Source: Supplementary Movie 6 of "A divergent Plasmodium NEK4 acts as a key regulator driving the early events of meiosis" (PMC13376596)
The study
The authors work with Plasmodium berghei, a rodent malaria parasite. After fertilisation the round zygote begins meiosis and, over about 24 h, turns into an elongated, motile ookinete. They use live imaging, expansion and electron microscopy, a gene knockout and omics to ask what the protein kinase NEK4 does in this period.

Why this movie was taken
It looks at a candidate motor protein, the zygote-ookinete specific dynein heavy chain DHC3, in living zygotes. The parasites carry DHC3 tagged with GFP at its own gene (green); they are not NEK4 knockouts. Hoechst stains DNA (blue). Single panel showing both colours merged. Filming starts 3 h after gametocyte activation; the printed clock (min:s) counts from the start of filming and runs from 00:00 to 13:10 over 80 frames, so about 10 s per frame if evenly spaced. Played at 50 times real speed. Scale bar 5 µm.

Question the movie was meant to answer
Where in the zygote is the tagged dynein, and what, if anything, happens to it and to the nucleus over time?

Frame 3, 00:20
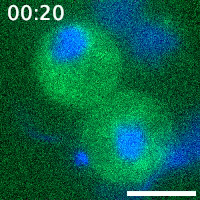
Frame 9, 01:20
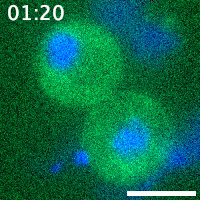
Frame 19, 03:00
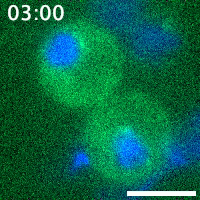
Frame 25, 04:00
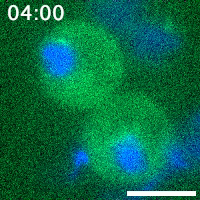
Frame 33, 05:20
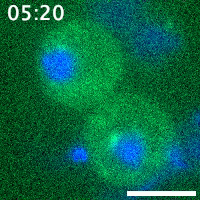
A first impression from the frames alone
A small, lasting DHC3 pool forms one mobile site per nucleus and sweeps around the rim while the cells stay put. Seen: against a cytoplasmic DHC3-GFP haze, each nucleus usually carries one enriched patch or focus at or just outside the Hoechst edge. It survives fadings, reverses direction and changes angle by tens of degrees while the nuclei shift, turn and deform, and neither nucleus divides. Known: in fission yeast meiosis, dynein moves the nucleus by way of microtubules attached at the spindle pole body. Inference: the early malaria zygote may have a horsetail-like nuclear movement, with DHC3 at a nuclear microtubule-organising centre. A stage-specific dynein in that place during meiosis would be notable. The movie gives location and coincidence, not cause.

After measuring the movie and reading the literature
Dynein spot at the moving zygote nucleus
In two of two living malaria zygotes filmed at 3 hours, a GFP-tagged motor protein gathers at one visible place on the edge of the nucleus and shifts around it while the nucleus moves and the cell stays still; the source paper already reports such spots and already proposes that the motor helps move the nucleus.

A malaria zygote's nucleus moves about early in meiosis. Does the zygote-specific dynein DHC3 sit at one mobile place on it? No MTOC marker, third dimension or loss of DHC3 is available, so location at the MTOC and any motor role are untested.

What is seen, in two of two zygotes, is a green patch at the Hoechst edge. It beats area-matched cytoplasm in 71/80 frames (upper) and 64/80 (lower), at about 1.3-1.5 times cytoplasm, and its angular profile persists over 30 s; nuclear green is mostly lower than cytoplasm. It shifts and reverses by tens of degrees while nuclei move 1.5-1.7 um net and cells about 0.07 um.

Several measurements narrow the claim. The lower nucleus has no stable focus before about frame 18 (6 of the first 20 frames pass). The signal is often a crescent. In the upper nucleus it jumps 88 degrees in 10 s, one side fading as the other appears (r=-0.74), so one continuous object is not shown. A focus leaving the plane or two foci alternately visible would both do this. No frame has two clear sites at least 60 degrees apart, but the single zygote of the 5 h DHC3 movie shows two foci in 20/20 frames. That parallels the one, two and separated MTOCs in the paper's expansion microscopy.

A simple picture of a motor pulling from the front is not supported. The focus does not lead nuclear displacement in either nucleus and tends to trail in the lower one; the same test detects leading by EB1 in Movie 5, but not by NEK4 in Movie 3. An apparent alignment with the nuclear long axis vanished once green leakage and a time-shift null were included. I still prefer DHC3 at or near the MTOC and its perinuclear microtubules (about 60%), with a broader perinuclear microtubule pool as main rival.

The finding is already in the source. The paper places DHC3-GFP at the nuclear periphery at 2-6 h and cites this movie, marks one or two foci around the nucleus in Supplementary Fig. 5c, makes the horsetail comparison and draws 'Dynein?' beside MTOC and moving nucleus in Fig. 6. In fission yeast a meiosis-specific dynein at the spindle pole body, required for horsetail movement, is established. What is left is a descriptive track and a caution about number and direction.

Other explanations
(a) DHC3 along perinuclear microtubules or envelope without MTOC focus, local bundles entering and leaving focus: about 25%. For: crescents, jumps, no leading, no axis alignment. Against: compact foci in many frames, two discrete foci at 5 h. (b) Two foci alternately in focus in the upper nucleus: about 30%, overlapping with the main explanation. For: r=-0.74, two foci in Movie 7. Against: never two clear sites >=60 deg apart in one frame; one focus leaving the plane also fits. (c) Cytoplasm or ER squeezed beside the nucleus: under 10%; against: beats area-matched cytoplasm in 71/80 and 64/80 frames. It remains the best reading of the lower nucleus before f18. (d) Bleed-through: about 1%. (e) Drift: excluded in plane (0.07 um); whole-cell rotation under 10%, no cortical landmark in this movie.

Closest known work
Nearest: PMC13376596 (source, opened): same location, same movie, same hypothesis; no DHC3 track. Next: PMC1885245 (S. pombe review, opened by keyword): dynein heavy chain Dhc1 is expressed only in meiosis, lies at SPB and astral microtubules in prophase I and is needed for horsetail movement; function shown there, not here. PMC12776498 (preprint, opened by keyword): horsetail comparison and DHC3 speculation; no DHC3 localisation in the passages found. Abstract only: PMC9242646, PMC10071310 (KASH5-dynein), PMC10499817 (Plasmodium ARK2/EB1). Not open: PMC2671556, PMC2133150. Liu et al. 2024 (P. yoelii DHC3) not found; known only through the source as cytoplasmic and cortical. Left as new: only the descriptive track and the lack of leading in two nuclei.

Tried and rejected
Leading of nuclear displacement: not found for DHC3 (2 nuclei) or NEK4 (1), found for EB1 (1). Pole alignment with the long axis: the 13 deg offset in a check did not survive leakage correction and a time-shift null, so it is dropped. Two simultaneous sites at 3 h: 0/80 frames in each nucleus by the strict test. Focus fixed in the cell with the nucleus moving past: only late in the lower zygote (f61-80 SD 0.09 against 0.18 um), not in the upper. Repeated frames: none. Failed scripts: checks.

